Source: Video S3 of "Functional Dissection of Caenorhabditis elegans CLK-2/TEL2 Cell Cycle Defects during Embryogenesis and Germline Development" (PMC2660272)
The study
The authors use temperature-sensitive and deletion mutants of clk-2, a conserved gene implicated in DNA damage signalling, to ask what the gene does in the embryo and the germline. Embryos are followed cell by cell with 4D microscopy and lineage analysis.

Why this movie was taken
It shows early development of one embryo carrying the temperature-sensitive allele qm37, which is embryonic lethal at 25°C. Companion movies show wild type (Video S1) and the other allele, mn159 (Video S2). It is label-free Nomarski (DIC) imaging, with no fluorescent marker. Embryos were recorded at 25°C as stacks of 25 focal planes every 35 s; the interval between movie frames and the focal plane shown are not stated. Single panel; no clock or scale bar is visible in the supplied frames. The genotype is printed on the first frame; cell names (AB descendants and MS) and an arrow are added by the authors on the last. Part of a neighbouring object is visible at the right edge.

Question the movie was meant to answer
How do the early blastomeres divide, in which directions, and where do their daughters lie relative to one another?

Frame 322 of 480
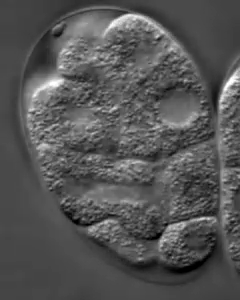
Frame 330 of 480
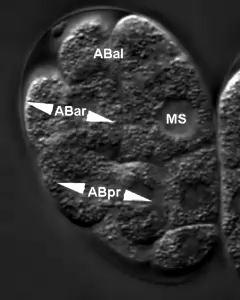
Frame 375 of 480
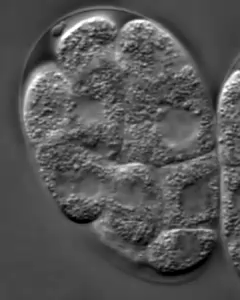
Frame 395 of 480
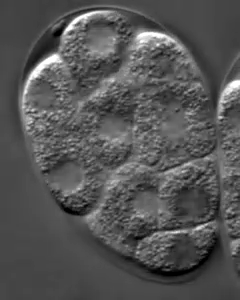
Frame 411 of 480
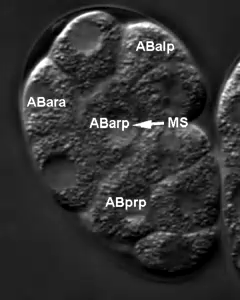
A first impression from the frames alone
ABarp sits beside MS where ABara should be. Seen: at 411 the authors' arrow runs from MS to ABarp, while ABara lies on the far dorsal side of ABarp, away from MS. ABalp stays near MS. Known: MS normally induces ABara and ABalp through GLP-1/Notch to make pharynx. Inference: the turned ABar division has swapped its daughters, so ABarp may receive the signal and ABara may miss it. This would turn a spindle error into a fate error and could contribute to lethality. Fate is not visible here.

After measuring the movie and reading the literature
Wrong sister cell touches the signalling cell
In this one mutant worm embryo a cell divides at the wrong angle, so the wrong one of its two daughters ends up against the neighbour that sends a fate signal; this is real, but it is exactly what the authors reported and labelled.

In a normal worm embryo, the cell MS touches and signals to two granddaughters of ABa, ABalp and ABara, and this starts part of the pharynx (established knowledge). The first reader noticed that in this clk-2(qm37) embryo MS lies against ABarp instead of ABara.

One needed test cannot be run: each frame shows one focal plane, so a touch between MS and ABara at another depth cannot be excluded from the movie alone. The authors' 3D nuclear model, made from full stacks, argues against it.

In the plane shown the observation holds. The seven distinct images from frame 387 to 411 show ABara at the dorsal edge, ABarp in the middle and MS on the ventral side. In 3 of 3 images 387-395 the MS nucleus is 61-67 px from ABarp and 125-134 px from ABara; in 6 of 6 unlabelled images the ABara-ABarp line runs 42-46 degrees off the long axis toward MS. By eye a boundary separates ABarp and MS with no cell between. Against: three earlier images, just after division, gave noisier angles of 48-62 degrees, and nuclear distance alone does not prove contact, since in wild type both sisters look almost equally far from MS in projection.

The other two movies agree, one embryo each. In mn159 MS is 58-75 px from ABarp and 112-125 px from ABara. In wild type the arrow goes to ABara. By the authors' arrows the ABar and ABpr divisions are about 7 degrees apart here, 26 in mn159 and 77 in wild type.

The swap follows from the misdirected ABar division. What it does to signalling and fate is not seen here. The paper says ABara and ABarp take the fates of ABala and ABalp, 'data not shown'. On lethality, 'could contribute' is right, but the counts speak against a sole cause: 0 of 28 and 0 of 32 embryos enter morphogenesis, while 6 of 12 and 2 of 7 show the defect.

None of it is new. The source paper states that ABarp instead of ABara contacts MS, measures the angle (48±6 degrees), cites this video, and draws the same arrow in Figure 4. The same sequence is reported for ced-10/Rac in PMC2814829. A published correction could not be opened.

Verdict: confirmed, already in the source paper, low interest.

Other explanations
1. Focal-plane or projection illusion: ABara touches MS at another depth. About 3%. For: one plane per frame; wild-type 3D panel shows almost equal projected MS-ABara and MS-ABarp distances (about 191 v 208 px, read by eye). Against: the mutant 3D panels separate them (ABarp/ABara distance ratio about 0.42 in qm37 and 0.67 in mn159), and the authors lineaged full stacks.
2. Swapped ABara/ABarp names: about 2%. Against: the ventral daughter lies posterior along the embryo axis in every measured frame, and mn159 shows the same.
3. Squeezing by the neighbouring object or odd mounting: about 3%. For: an object presses at the right edge. Against: mn159 shows the defect with no such object in view, and it recurs in 6 of 12 qm37 embryos.
4. Slow cell cycle rather than a spindle fault as the upstream cause: cannot tell. The cycle is delayed in both alleles; the paper proposes the defect is not linked to the delay.

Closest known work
PMC2660272 (source, opened): identical finding in the same embryo. Nothing is left as new.
PMC2814829 (opened), nearest other paper: ced-10/Rac embryos show the same ABar failure; ABarp instead of ABara contacts MS, ABara is not induced, and ABarp takes ABalp fate; ABar divides parallel to ABpr in ced-10 and mom-5. Same geometry and consequence; differs in gene, and ced-10 also affects EMS.
PMC4624771 (opened): lat-1 tilts ABal so that both its daughters touch MS, lethal. Same principle, different cell.

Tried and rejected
A blind texture-minimum map on mn159 was too uneven to identify all nuclei; a seeded search worked better, but the ABarp minimum stayed weak. Wild-type ABarp is not labelled in Video S1, so no ABarp/ABara ratio was taken from it. Contact duration in minutes was not estimated because the interval between movie frames is unstated and frames are padded. Searches for Notch-reporter tests in clk-2 embryos found none.

